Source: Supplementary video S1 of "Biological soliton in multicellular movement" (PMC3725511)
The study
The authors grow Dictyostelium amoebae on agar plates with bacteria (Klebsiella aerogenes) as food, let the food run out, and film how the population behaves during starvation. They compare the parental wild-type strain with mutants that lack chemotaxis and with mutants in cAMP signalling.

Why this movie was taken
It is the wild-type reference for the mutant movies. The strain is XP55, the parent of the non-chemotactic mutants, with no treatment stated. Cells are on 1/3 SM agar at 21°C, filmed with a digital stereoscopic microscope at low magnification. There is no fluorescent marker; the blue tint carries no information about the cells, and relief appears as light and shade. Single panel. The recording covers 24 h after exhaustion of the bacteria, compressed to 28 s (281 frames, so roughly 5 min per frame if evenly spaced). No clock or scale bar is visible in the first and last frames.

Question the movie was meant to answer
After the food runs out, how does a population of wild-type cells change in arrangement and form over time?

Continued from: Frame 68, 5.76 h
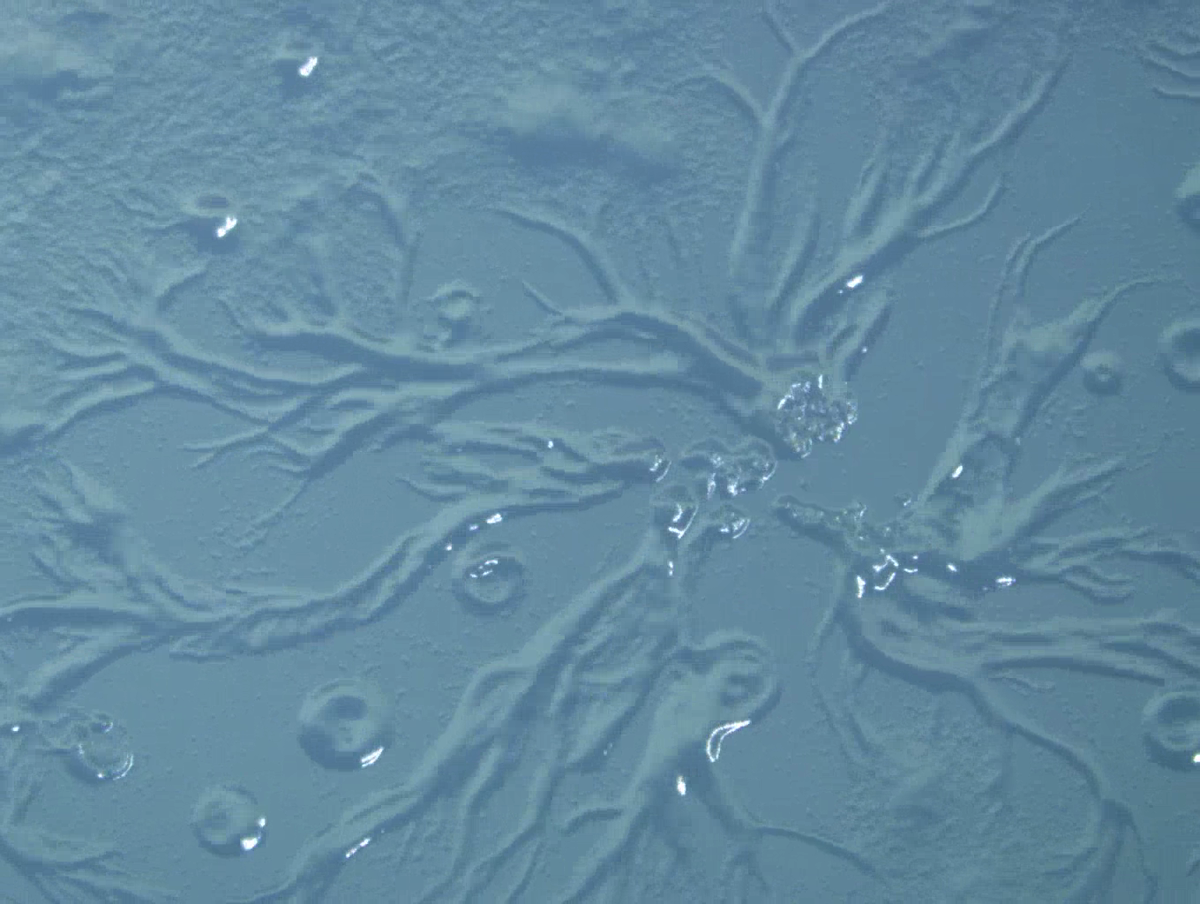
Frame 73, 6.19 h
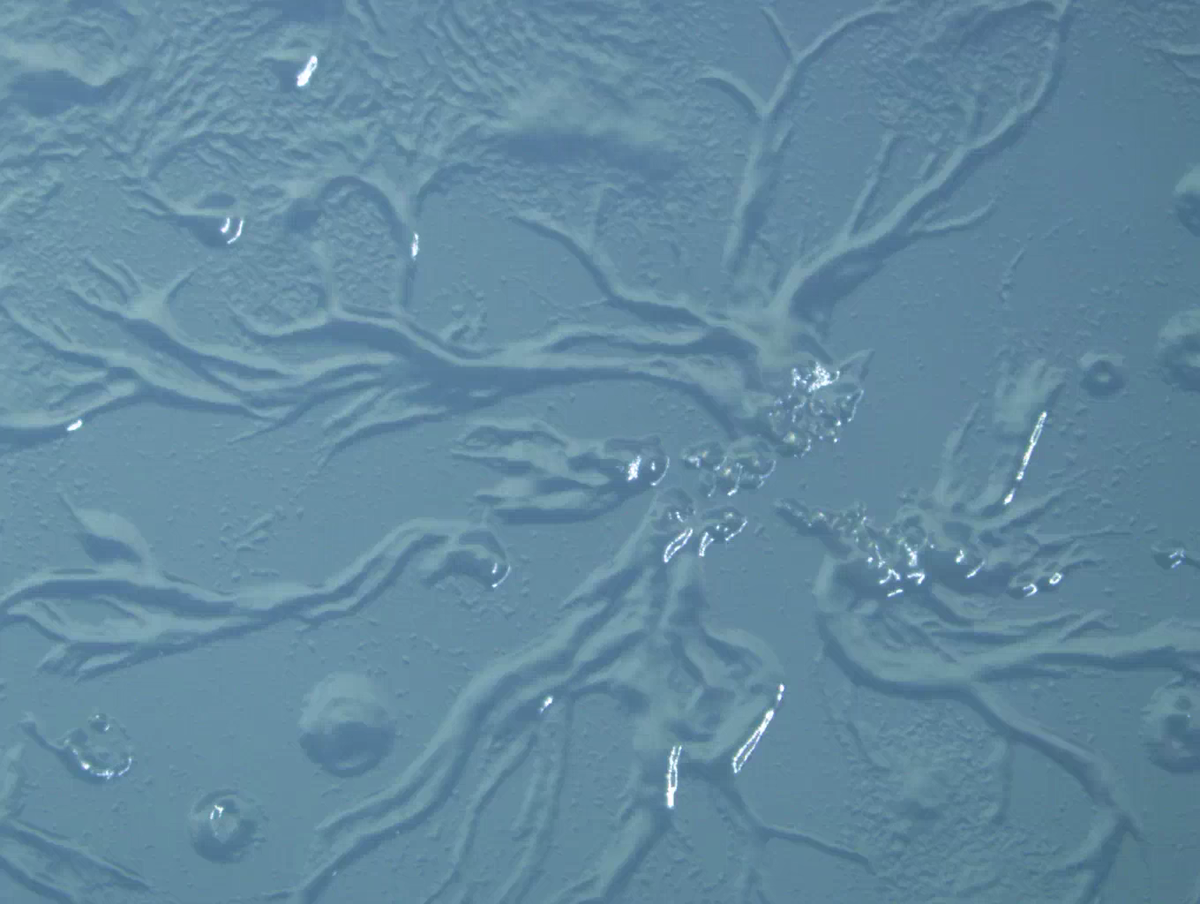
The amoebae now redirect whole streams to local centres, so territories are dividing while recruitment continues. The next long trunk, on the side away from the lagging carpet, breaks from its inner strands by about 5.94 h. Its free end bends into the neighbouring ring mound and merges with it by about 6.0 h, while the stranded inner pieces shorten toward the central clumps. Probably the mound's cAMP outcompeted the distant centre, although contact and adhesion could have captured the stream.

The stream-fed mound does the reverse: its ring opens into a broad loop joined to adjacent streams. I was too quick to call it a successful competitor. Another isolated ring fills into a dome, perhaps as cells pile inward, and the small mound beside the upper trunk is almost wholly absorbed.

The lagging carpet breaks into many short ridges, some feeding the upper trunk, so its cells are now joining aggregation. On the opposite side, outer branches drain and clumps multiply along the trunks. No clear tips have formed.

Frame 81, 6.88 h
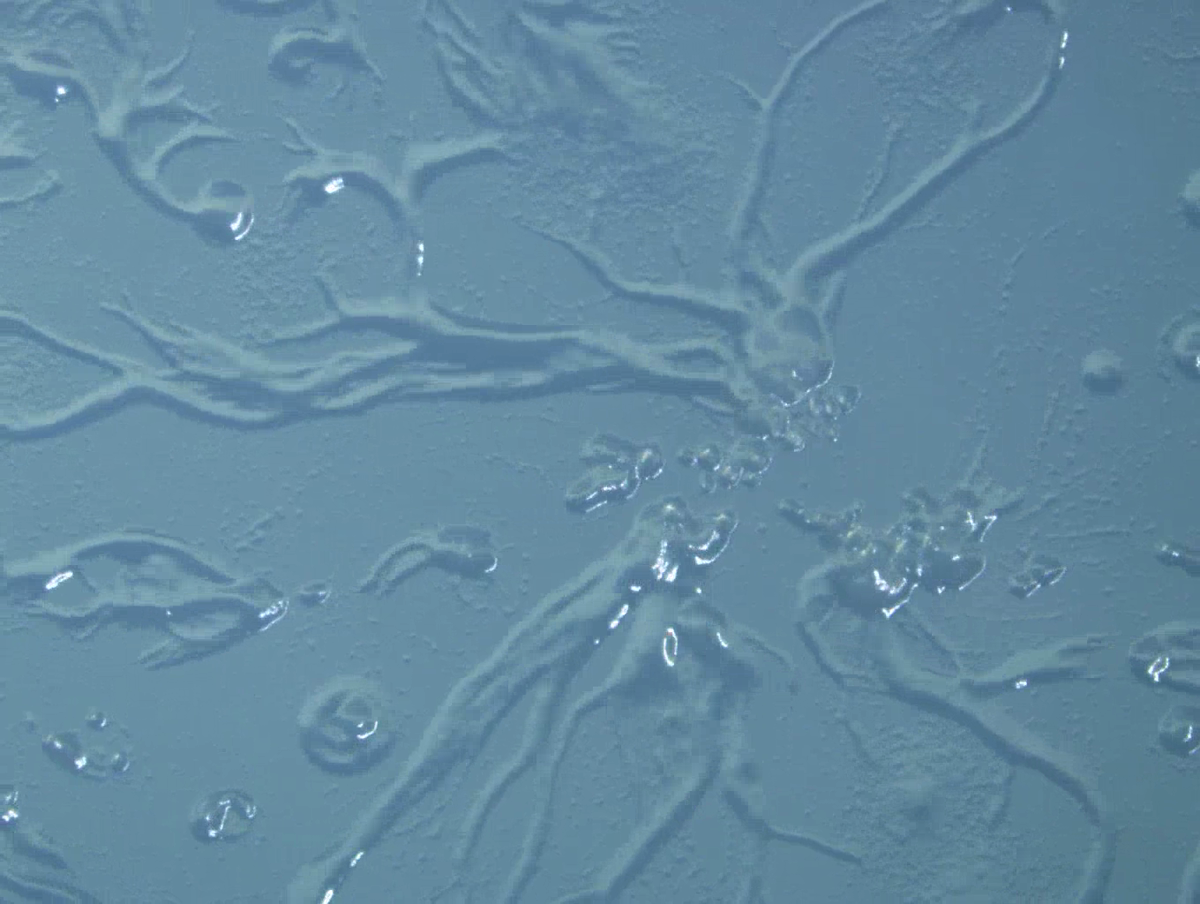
The amoebae have brought the lagging carpet into aggregation, and it is splitting into its own territories instead of all joining the older centres. Its short ridges fuse into thicker streams by about 6.5 h, and one ends in a curled hook at a glinting local mound. The large swellings break up into ridges, so they probably held many amoebae, weakening my idea of leftover food there.

Older streams also subdivide. The long trunk nearest the isolated dome snaps around 6.45 h, its inner piece shortening and its outer part gathering into a closed loop. Probably local cAMP sources now outcompete distant ones, though tension could also break the stream. The stranded strands contract into a compact body. The broad loop collapses by 6.8 h as rounded masses appear nearer the centre, suggesting its cells were drawn inward.

Where the upper trunks meet, incoming cells now build a smooth mound behind the small clumps. The isolated dome becomes a ring around a raised core, so the filling I noted was not lasting. No tips are clear.

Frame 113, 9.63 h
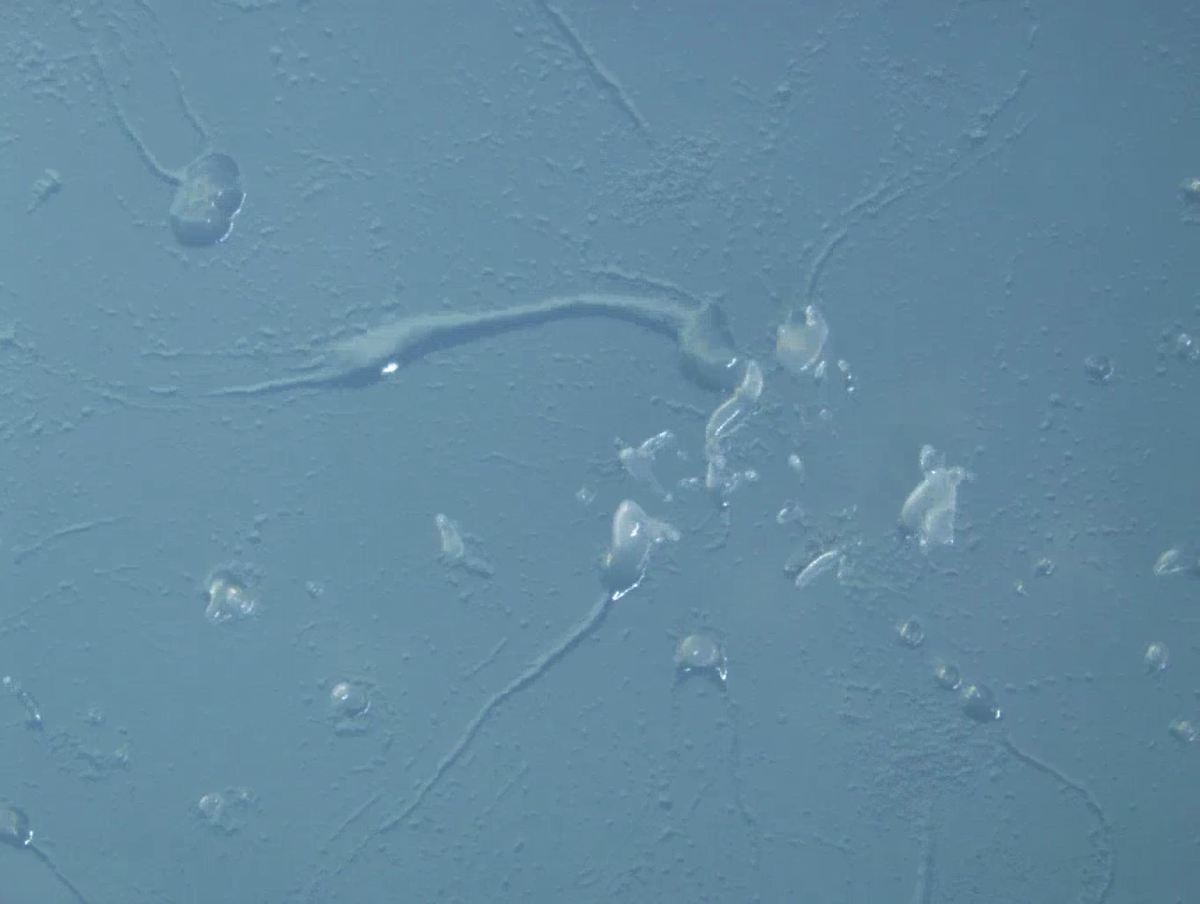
The amoebae are finishing aggregation and beginning multicellular morphogenesis. Parallel streams fuse and drain: the upper trunk keeps several strands at its inner end past 8.3 h and is a single cord by about 9 h, while its outer end retreats inward, leaving faint tracks and scattered cells. Supply to the mounds is therefore running out. The far trunk instead breaks into a row of small mounds, while the curled hook winds into a ring and rounds up by 9.63 h.

The oldest groups change form first. Central mounds bulge into pale, raised lobes from about 8 h, then lengthen into fingers; by 9.63 h some are curved and slug-like, though migration is not yet clear. Even small clumps elongate separately, so size does not seem to prevent progression. In other work, prestalk cells sort to a tip that organises the mound through cAMP; that is probably under way, but cell types are invisible here. Later mounds remain domes.

My picture of separate lagging territories was too simple: one branched group drained into the upper trunk by 8.3 h.

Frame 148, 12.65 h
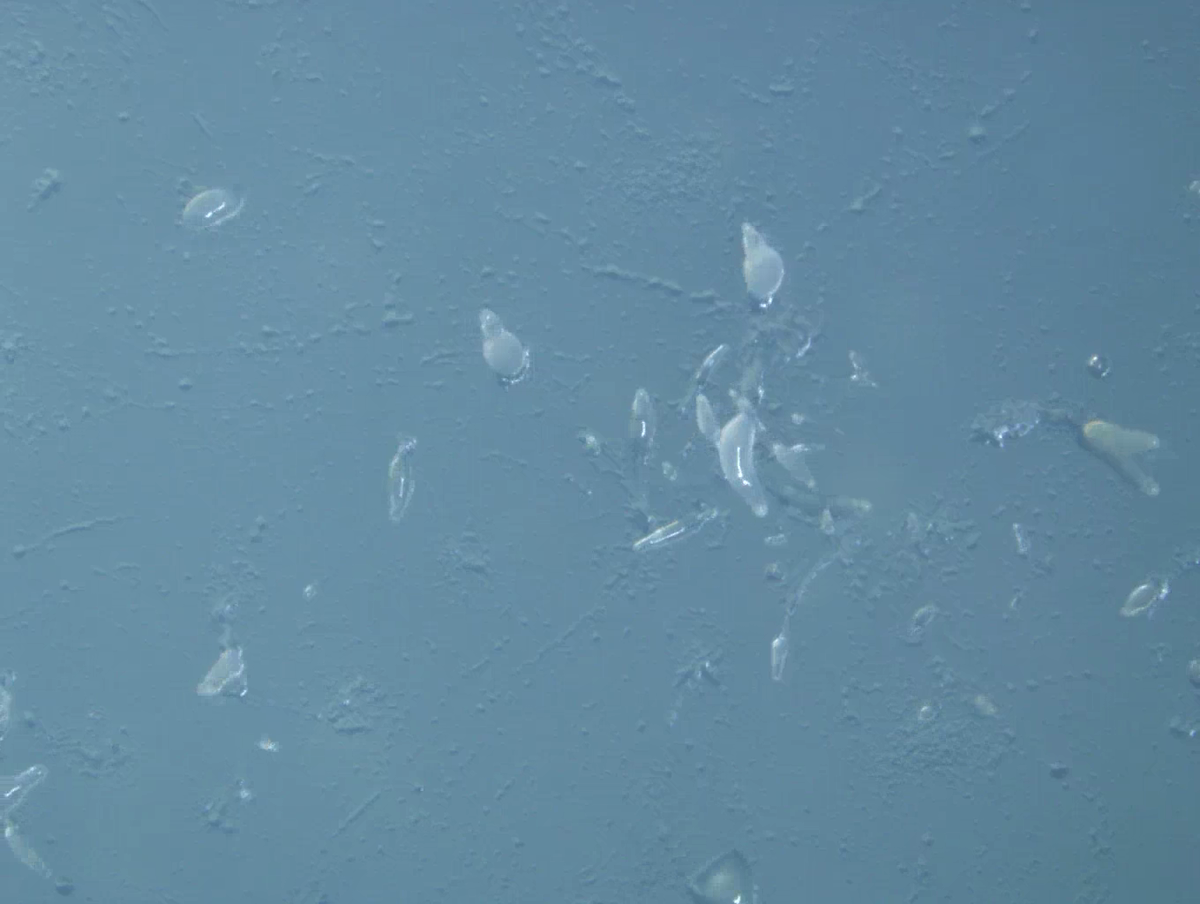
The amoebae have completed aggregation, and many mounds are now migrating slugs. The last big trunk drains into its mound by about 11 h, leaving a residual track; that mound then rounds up and bears a narrow tip. Neighbouring mounds raise fingers from about 10 h, which lie over and travel. One moves from the old centre toward the former lagging ground, and another leaves across the agar, as collapsed, glinting trails form behind several bodies, probably shed slime sheath and stragglers. This settles the migration I left open at 9.63 h.

In other work, the tip organises the slug while cells push forward inside the sheath. Whether it still paces cAMP waves during migration is disputed: one study imaged waves starting at the tip (PMC6478855), another found that they fade as slugs set off (PMC6345914). The directions differ here, so no single light or chemical cue evidently dominates. One slug keeps two prongs and is forked by 12.65 h, suggesting neither tip suppressed the other.

Two bodies become pear-shaped with a nipple-like tip: the mound fed by the last trunk, and the slug that had set out toward the former lagging ground, which has shortened. Both may be starting culmination or rearing up; no stalk is visible.

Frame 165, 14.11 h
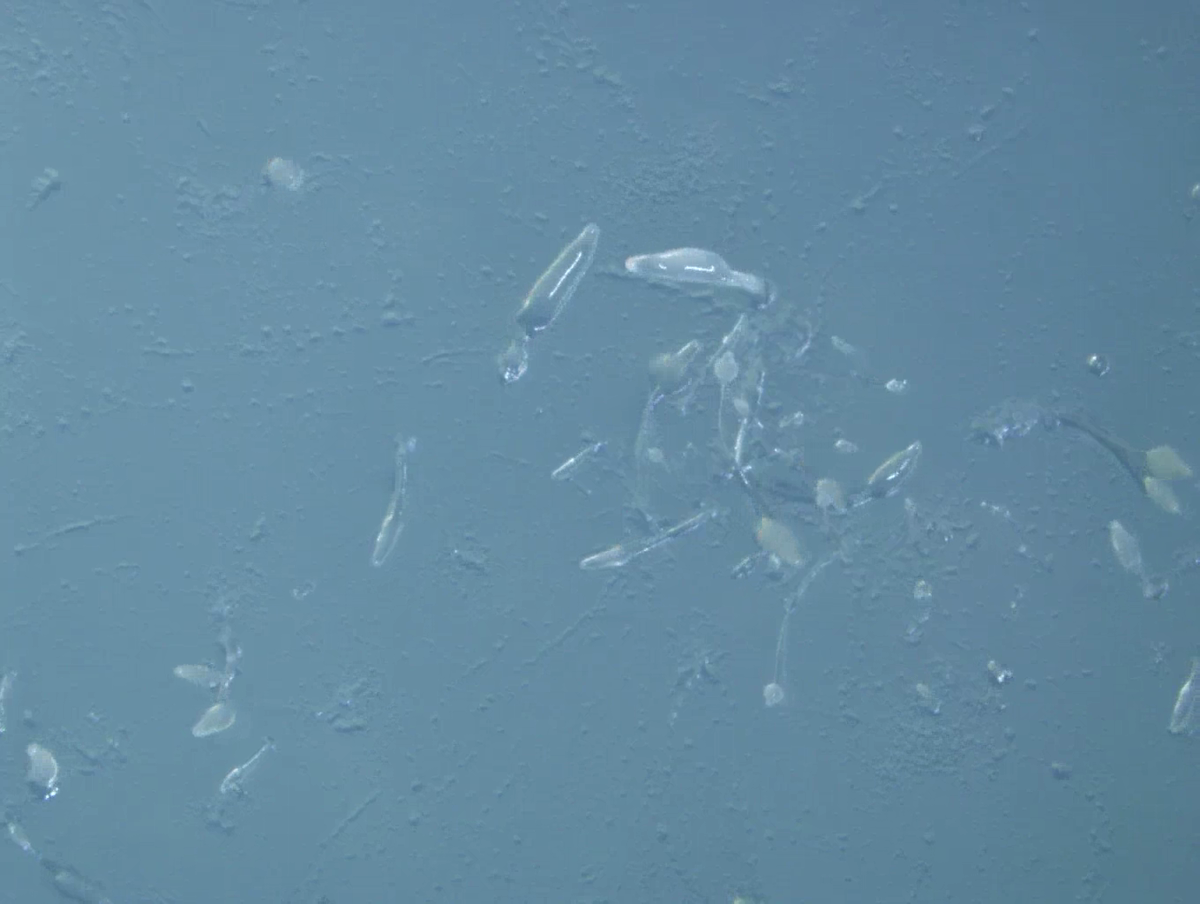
The population is no longer in step: large bodies are still slugs while several smaller ones stop travelling and round up. The two pear-shaped bodies lean over and lengthen from about 13.2 h. One, the slug that had paused, sets off again and pulls clear of a glinting remnant; the other, fed by the last trunk, stays fixed at its base, which has begun to narrow. Culmination is therefore ruled out so far only for the first.

The forked slug's prongs separate into two bodies sharing one trail by 14.11 h, and a broad mass among the outlying groups also divides. Each tip has probably captured its own following cells, acting as an independent organiser.

Near the old centre, the large slug shortens into a dull oval after 13.4 h, while smaller bodies become bulbs at the ends of fine threads. This probably marks the start of culmination: in other work, prestalk cells then build a cellulose tube that lifts the prespore cells. Some threads are continuous with migration trails, however, so stalks are not yet certain.

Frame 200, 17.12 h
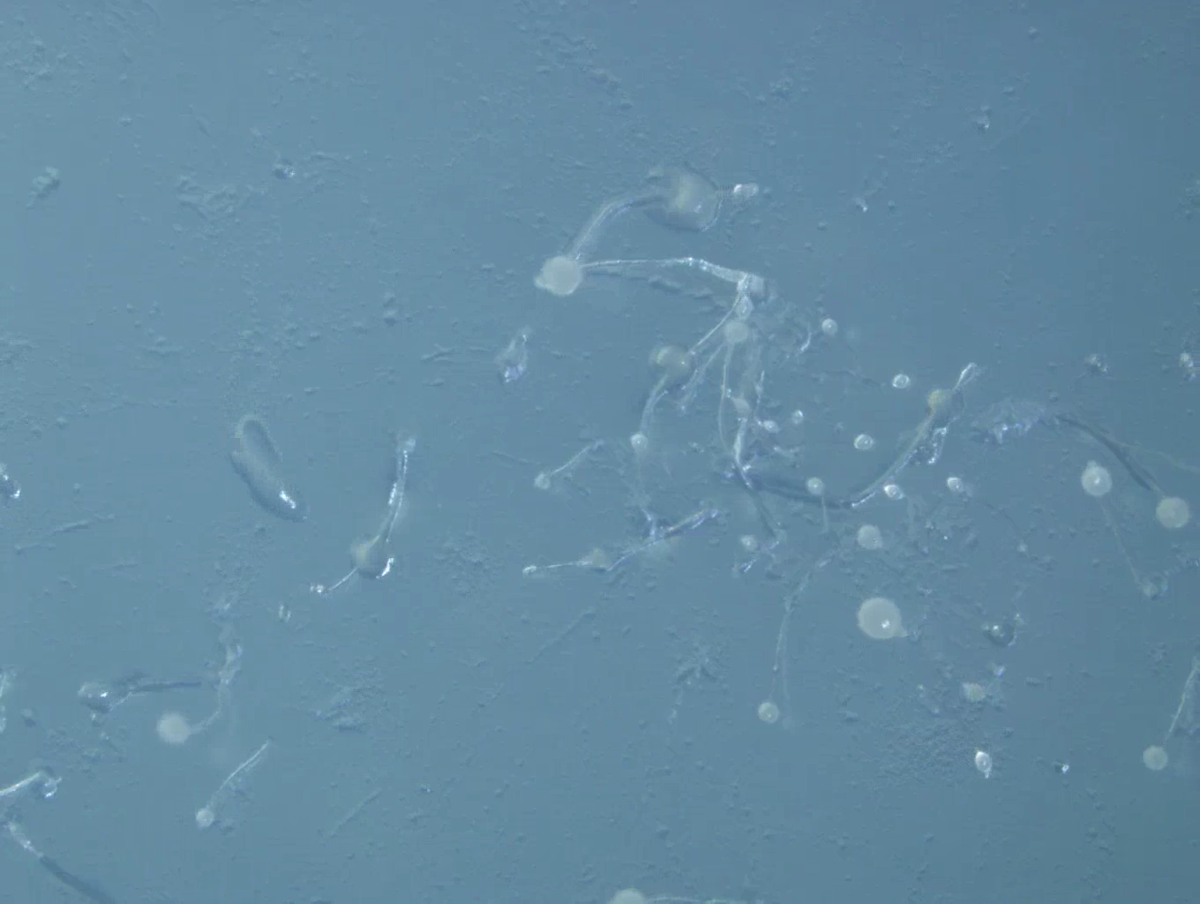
Most groups are now culminating, converting slugs and upright fingers into fruiting bodies at different times. The clearest case is the large slug beside the old centre. Its base stays anchored while its cells gather into a club at the far end from 14.62 to 16.09 h; by 17.12 h this is a pale ball on a thin, tapered stalk. Similar heads now end fine threads across the field, settling my doubt about stalks in many of them. In other work, prestalk cells enter a cellulose tube, vacuolate and die, while prespore cells ride up it and encapsulate; neither fate is resolved here.

Both offspring of the forked slug round into heads on separate threads that branch from their shared trail. One has done so by about 14.6 h and its lengthening thread carries it out of view by about 15.8 h; the other follows by about 15.5 h, consistent with independent organisers. Other bodies stay swollen partway along prongs, so their ascent may be slow or obstructed.

The late mound on the former lagging ground instead pulls away from a glinting remnant as a slug by about 14.6 h, doubles back past its starting place by about 15.5 h and keeps travelling. Its neighbours' culmination has evidently not forced its own.

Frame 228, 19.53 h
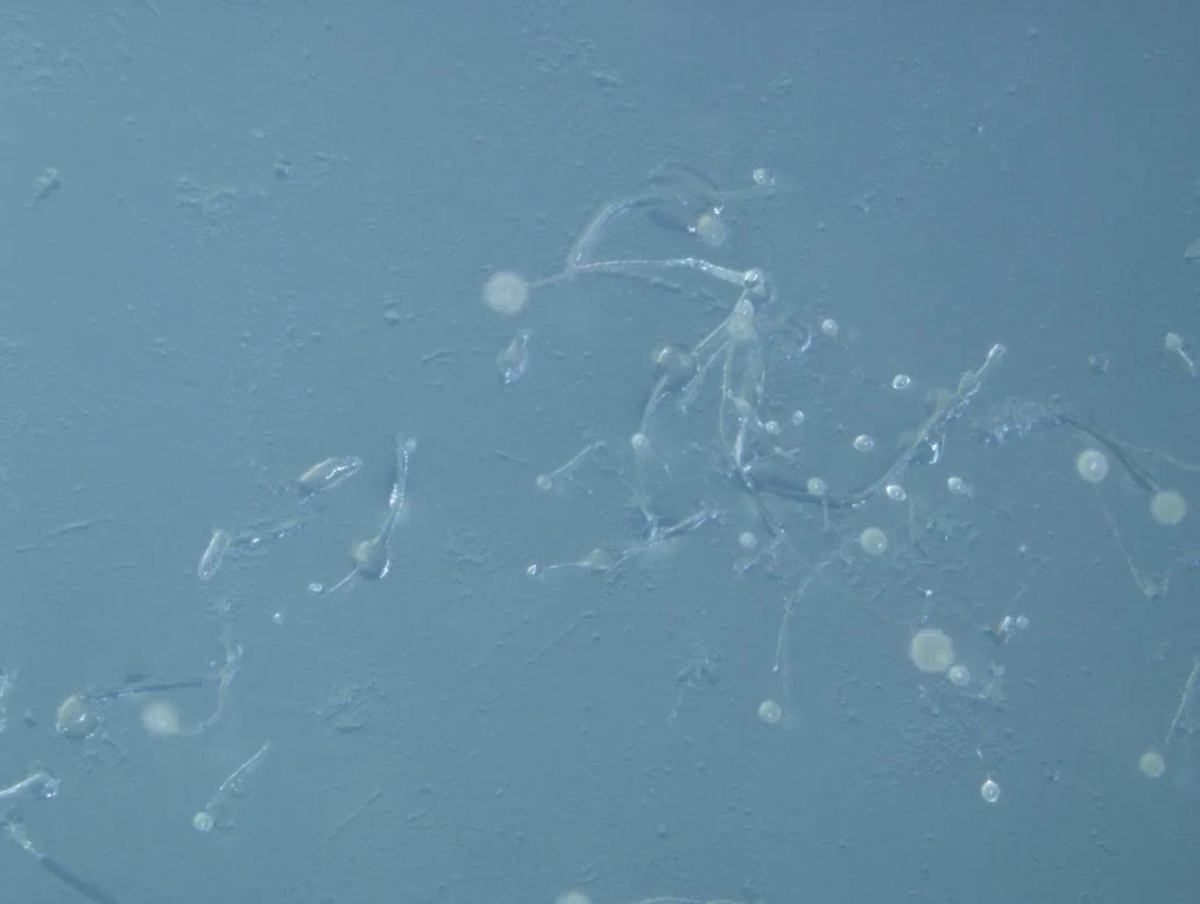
Most groups are finishing culmination: heads move farther from their anchors as stalks lengthen or straighten. The head beside the old centre moves steadily outward, exposing more stalk, and a large neighbouring head also shifts, while a smaller separate head approaches until the two almost meet in view. Stalk extension probably drives this, though tilting could contribute because we look down from above.

Slower groups also change. The broad swelling near the old centre narrows and by 18.75–19.53 h leaves a compact pale mass beside a collapsed remnant; no stalk of its own is visible, so it need not be a spore head. A body paused partway along a prong moves toward its tip, which supports slow ascent there. Other swellings hardly move and may be stalled.

The remaining slug reaches the base of a prong and bunches up at its front at 17.7–17.9 h. The bunched front then turns back and is a separate body by about 18.4 h, leaving its rear behind. The two parts move apart, with a trail beside them. The obstacle may have stalled the front, and the rear cells probably escaped the original tip's inhibition, attributed in other work to adenosine (PMC3488011), and formed a second organiser; neither part yet has a clear stalk and head.

